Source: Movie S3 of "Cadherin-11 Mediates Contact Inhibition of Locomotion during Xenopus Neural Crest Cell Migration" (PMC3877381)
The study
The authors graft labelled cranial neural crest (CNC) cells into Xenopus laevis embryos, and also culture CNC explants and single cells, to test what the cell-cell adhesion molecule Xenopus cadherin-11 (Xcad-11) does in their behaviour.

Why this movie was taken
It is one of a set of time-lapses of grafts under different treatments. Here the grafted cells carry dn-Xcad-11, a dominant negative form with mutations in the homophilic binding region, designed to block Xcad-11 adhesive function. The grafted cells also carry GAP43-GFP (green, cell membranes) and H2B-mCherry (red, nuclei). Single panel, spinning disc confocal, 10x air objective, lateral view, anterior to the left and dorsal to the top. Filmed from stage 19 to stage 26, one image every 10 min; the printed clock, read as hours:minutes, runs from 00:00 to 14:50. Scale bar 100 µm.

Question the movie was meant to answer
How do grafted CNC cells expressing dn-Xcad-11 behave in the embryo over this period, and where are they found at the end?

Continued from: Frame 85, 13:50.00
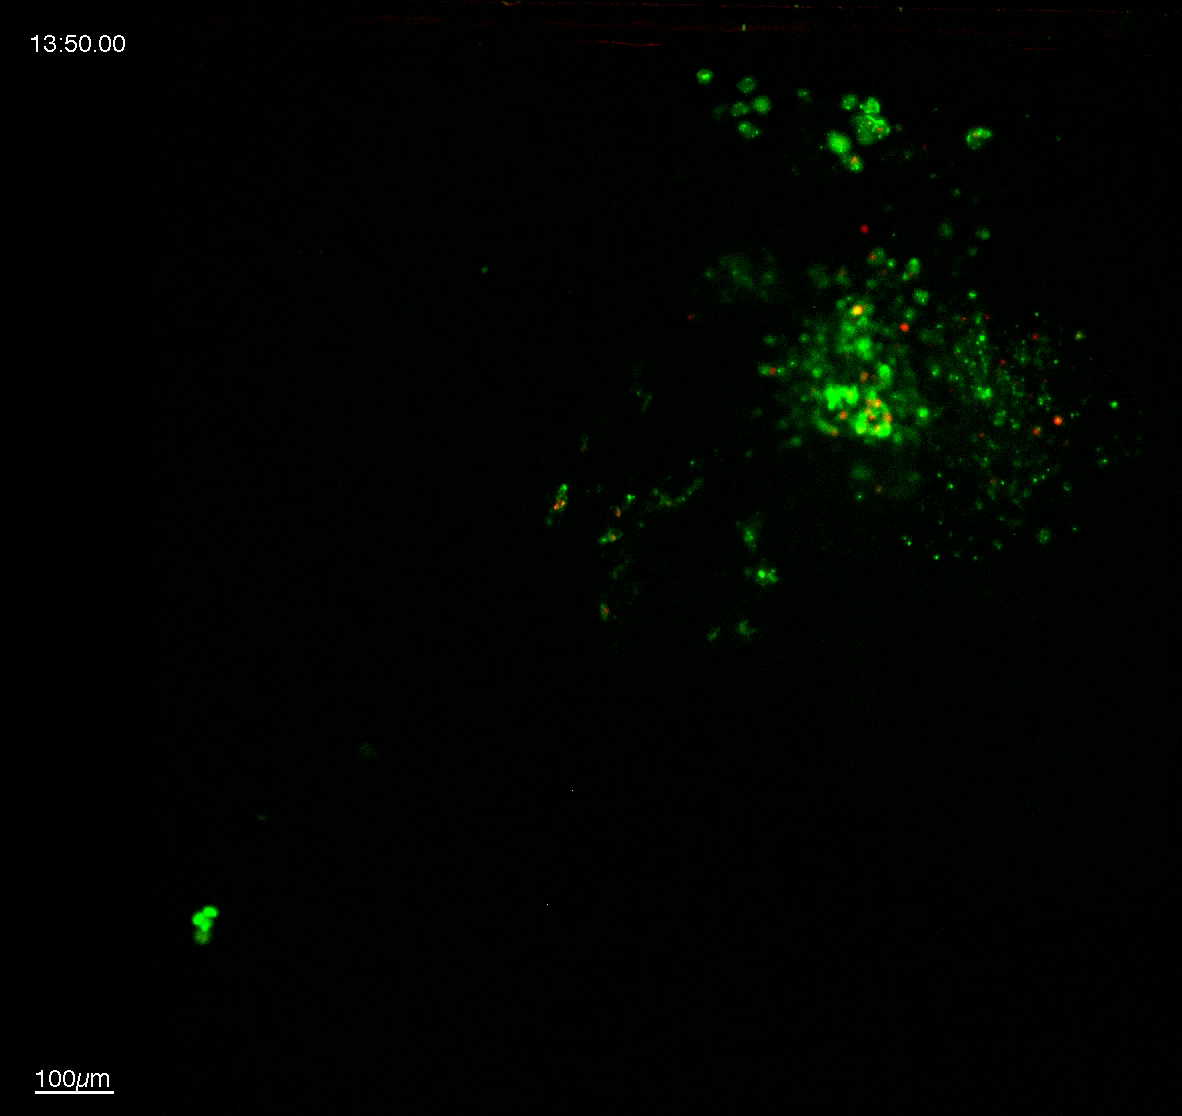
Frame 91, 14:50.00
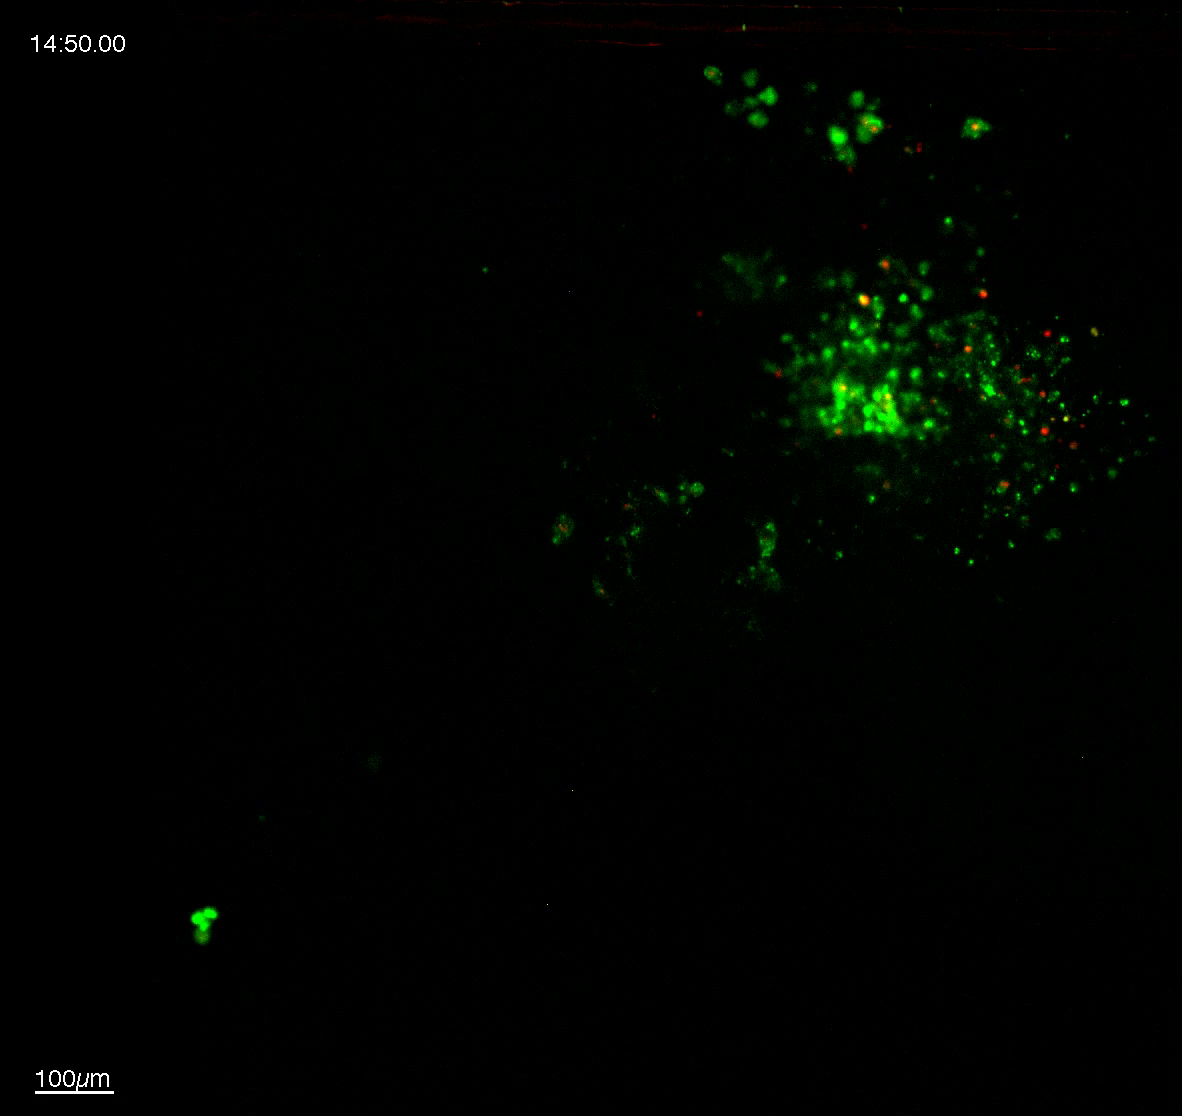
The grafted crest ends the movie, at about stage 26, as a crowded dorsal mass and a patchier posterior population, with only scattered cells farther ventrally and no continuous stream toward the arches. Set against its start as one small patch, the mass has broadened and has drawn away from the dorsal cells, from about 200 µm to about 330 µm, slowly and mostly between 02:30 and 12:10. Slow movement as a group or dorsoventral growth of the host could do this. Over this last hour the dorsal cells rise only about 3 to 12 µm, and the dorsal row shortens by about 4%, so embryo elongation does not visibly stretch it here.

The elongated anterior ventral cell differs, shifting about 30 to 40 µm ventrally, fastest before 14:10. The small H2B-mCherry-marked body dorsal to it goes the same way but only about 10 to 15 µm, while compact cells nearby stay put. This renews the case for slow crawling, although faint signal leaves the smaller body's identity uncertain.

The posterior puncta remain distinct, but varying H2B-mCherry display still prevents cells and fragments from being separated. The outcome fits poor migration with dn-Xcad-11, though one graft cannot separate adhesion loss from graft damage.

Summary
Cranial neural crest normally leaves the neural border as a cohesive population and forms streams toward the pharyngeal arches, using cadherin contacts to coordinate movement. Here dn-Xcad-11 was designed to block cadherin-11 adhesion in the graft. The first 00:00 image duplicates the 14:50 image; the second is the true start, when the graft is one small patch. Until about 06:30 the embryo drifts ventrally, and a few cells move ahead of the main mass, most clearly between 03:10 and 05:10. The embryo then drifts dorsally, almost stopping by 12:40, and carries the graft with it. The dorsal row of labelled cells lengthens from about 215 to 345 µm between 04:30 and 14:50 and turns by nearly 30 degrees, probably through embryo elongation and lifting of the head. The main mass stays crowded but does not simply ride along: its distance from the nearer dorsal cells grows from about 175 to 195 µm at 02:00 to about 330 µm at the end. Slow ventral movement as a group or dorsoventral tissue growth could explain this. By 14:50 scattered cells lie ventrally, without a continuous stream.

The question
Most visible dn-Xcad-11 cells end in a crowded dorsal mass and a patchier posterior population; some remain separate dorsally, and a small scattered set lies ventrally. The 04:30 frame shows early ventral outliers, 10:30 and 11:50 show the persistent mass, and 14:50 shows the final distribution. In the companion wildtype graft (Movie S1), two streams are clear by 04:50, and by 12:30 at least three reach some 560 µm beyond the dense core; nothing comparable forms here. The Xcad-11 morpholino graft (Movie S2) also stays one cluster, but with hardly any ventral outliers. The movie therefore shows incomplete migration, with a few escapers. This agrees with reports that cadherin-11 lacking its homophilic site inhibits crest migration in Xenopus [PMC5708760]. Each condition is a single graft, arch boundaries are unmarked, and drift, focus and display vary, so impaired adhesion cannot be fully separated from graft damage or poor integration.

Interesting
A few cells separate from the mass. One elongated anterior ventral cell falls behind the rising dorsal cells by roughly 115 µm from 11:50 to 14:50, and moves some 70 µm ventrally after 12:40 while the embryo is nearly still, about 30 to 35 µm per hour. A smaller body dorsal to it takes the same direction, by about 50 µm. They may be crawling cells, perhaps with less dn-Xcad-11, or local tissue may be shifting. In the companion explant movie (S7), dn-Xcad-11 cells do leave their explant singly. Confidence is good for displacement, low to moderate for cause. Tagged dn-Xcad-11, host landmarks and 3D tracking would test this.

The mass remains crowded despite the intended adhesion block. Other cadherins or incomplete inhibition could hold it together, or the cells may simply be confined. Confidence in crowding is good, in residual adhesion low. Junction staining, dissociation assays and rescue grafts could distinguish these.

Fine GAP43-GFP puncta lie posteriorly, already visible around 06:40 to 08:40 and more numerous after 12:20, many without clear nuclei. They could be fragments of dying cells, shed membrane or small out-of-focus cells. Confidence is low, because display changes. A death reporter, cleaved caspase-3 staining and higher-magnification z-stacks with fixed settings would help.

